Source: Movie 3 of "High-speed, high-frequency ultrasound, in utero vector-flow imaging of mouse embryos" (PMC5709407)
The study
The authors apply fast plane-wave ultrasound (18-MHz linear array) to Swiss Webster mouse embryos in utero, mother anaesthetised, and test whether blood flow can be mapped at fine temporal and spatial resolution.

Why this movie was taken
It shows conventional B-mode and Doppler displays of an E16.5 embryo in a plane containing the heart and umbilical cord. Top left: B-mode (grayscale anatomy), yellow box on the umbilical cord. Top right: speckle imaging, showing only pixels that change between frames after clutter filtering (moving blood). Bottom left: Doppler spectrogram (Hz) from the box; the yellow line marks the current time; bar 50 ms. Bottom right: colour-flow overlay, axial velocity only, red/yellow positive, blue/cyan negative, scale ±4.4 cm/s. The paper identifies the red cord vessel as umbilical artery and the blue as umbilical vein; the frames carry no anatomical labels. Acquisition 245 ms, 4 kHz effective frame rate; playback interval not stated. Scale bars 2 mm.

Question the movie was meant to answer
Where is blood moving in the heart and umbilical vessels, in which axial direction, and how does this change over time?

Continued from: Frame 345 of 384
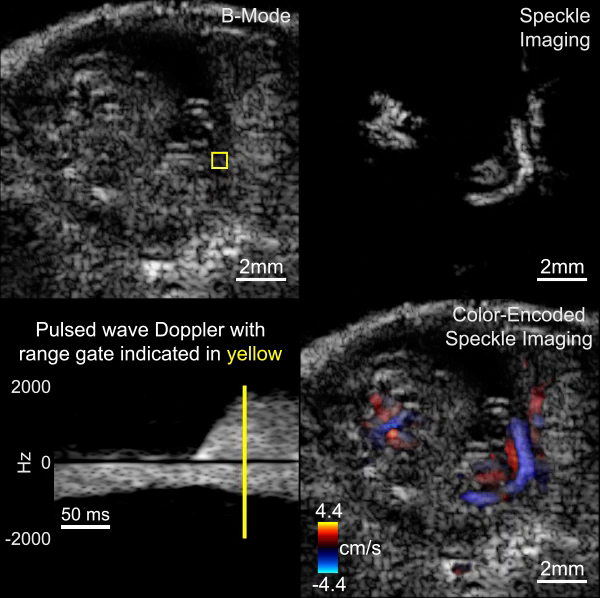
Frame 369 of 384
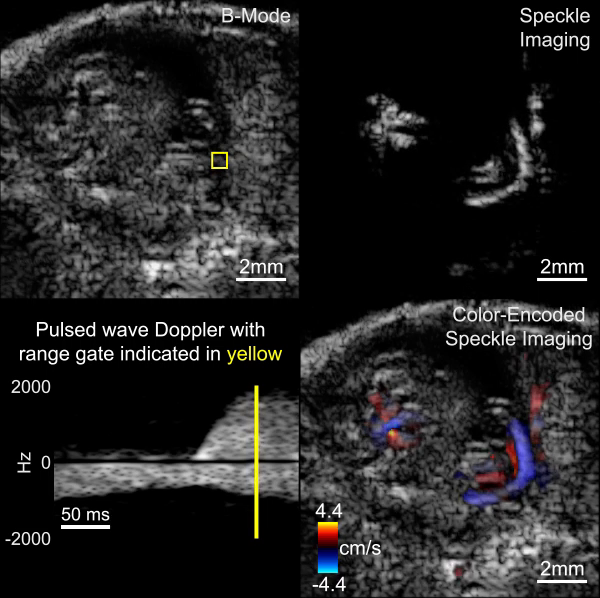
Ejection appears to continue, sustaining the umbilical artery on its systolic plateau. Over about 12 ms by the cursor, the fastest arterial cells hold near 1,600–1,800 Hz, so driving pressure and placental resistance are roughly balanced. The upright arterial segment on the embryo side narrows as the venous stream beside it broadens, without a matching fall on the trace, so I would not read this as declining flow; the fastest cells, at about 7 cm/s along the beam, also exceed what the velocity display can show.

In the heart, the positive core regains its fast spot by mid-interval and becomes more concentrated, near the top of the velocity scale. My suggestion that ejection was past its peak therefore looks premature. Blood may be passing through a narrower outflow as the ventricle empties, although a shift of the heart through the plane could have the same effect. The negative stream still curves around this core, fitting either recirculation beside a jet or a neighbouring outflow path.

The umbilical vein stays near −850 Hz, so venous recovery has levelled off. The previous arterial upstroke is absent, so a full beat has not been recorded.

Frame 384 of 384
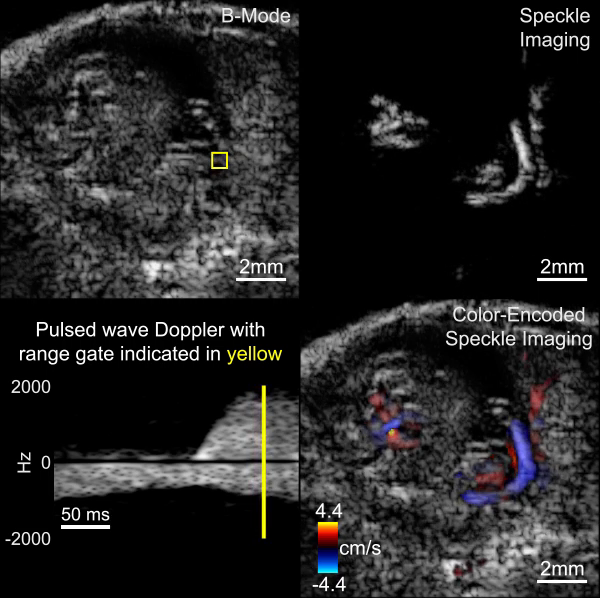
The heart is still ejecting as the movie ends, and the umbilical artery stays on its systolic plateau. Over about 8 ms by the cursor, the fast positive core keeps its place and speed. The negative stream curving around it narrows on the flank away from the cord, and the moving-blood patch becomes more compact there. The ventricle may be narrowing as it empties, or recirculation beside the jet may be weakening. A shift of the heart through the plane could look the same.

In the cord, positive flow on the vein's far side becomes slightly fuller and the lower embryo-side segment persists, while the upright one narrows further; the vein remains continuous near −900 Hz. The trace beyond the cursor holds arterial flow high to the end of the recording. With no earlier pulse and no fall, this beat must last longer than 245 ms if beats are alike. That means fewer than about 245 beats per minute, which is ordinary for fetuses of sedated mothers: other work under isoflurane found a mean of 219 at E17.5 [PMC3951091].

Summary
The embryo's heart drives blood to the placenta through the pulsatile umbilical artery, and the umbilical vein returns it continuously. Times run from the first frame, by the cursor. From 0 to about 115 ms the cord artery was nearly silent. Streams of opposite sign built up in the heart, peaked around 40–60 ms and declined, probably late filling. At about 93–103 ms positive flow replaced the negative stream while moving-blood signal fell to a minimum, probably as the ventricles began contracting with their valves shut. The cord pulse began near 118–123 ms, climbed for about 45 ms and held near 1,600–1,800 Hz from about 168 ms to the end (192 ms). Venous return eased from about −900 to −600 Hz around the upstroke, then recovered.

Signs in the heart are less secure than timing. Other work reports mouse fetal inflow of 33–42 cm/s [PMC3951091], whereas 4 kHz sampling at 18 MHz is unambiguous only to about 9 cm/s, and the display stops at 4.4. The authors' vector map of the same recording also turns at the switch, from fast flow toward the cord side to flow away from it, which supports a real reversal but does not prove it.

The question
The movie answers this partly. In the cord the vein moves blood in the negative axial direction throughout. The artery is weak in diastole (frames 1, 98, 178), accelerates in frames 253–330 and plateaus in frames 345–384. It is mostly positive, but sign alone does not name a cord vessel: a negative stream at the embryo end appears only with the pulse (frames 253–384) and in the vector map points away from the embryo, so it is probably artery on a stretch running away from the probe. In the heart, the movie shows where and when blood moves: spreading signal to frame 98, fading by frame 178, a new pattern from frame 203, and persistent opposing streams in frames 290–384. Chambers, valves and true flow directions are not resolved, because only axial motion is measured and fast flow may alias. Less than one complete beat was recorded.

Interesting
The vein's flow fluctuates, with its minimum near the arterial upstroke and recovery during systole. Atrial pressure waves, arterial squeezing of the vein or changing placental outflow could cause this; in human cords, modelling and Doppler suggest that arterial pulsation and placental compliance modulate venous flow [PMC13607996]. I am confident of the fluctuation but not that it repeats each beat. Several beats recorded at sites along the cord, with vessel diameters, would separate these causes.

The positive strip on the vein's far side is visible in diastole, when the embryo-side segments are weak (frames 98, 178), and lengthens with the pulse (frames 270–384). Mice have a single umbilical artery [PMC4227466], so it could be the same coiled vessel at a better beam angle, or a vitelline vessel. I am unsure; three-dimensional tracing with angle-corrected flow would tell.

The heart's pattern switches about 20–25 ms before the cord pulse, within a beat longer than 245 ms. The lag could combine isovolumic contraction, about 0.09 of the beat in mouse fetuses [PMC3951091], and pulse travel. The lag is moderately secure, its cause unproven. A beat this long is ordinary under anaesthesia, where 219 beats per minute was found at E17.5 [PMC3951091]. Simultaneous aortic and cord gates with an embryonic ECG, at several anaesthetic doses, would test both.

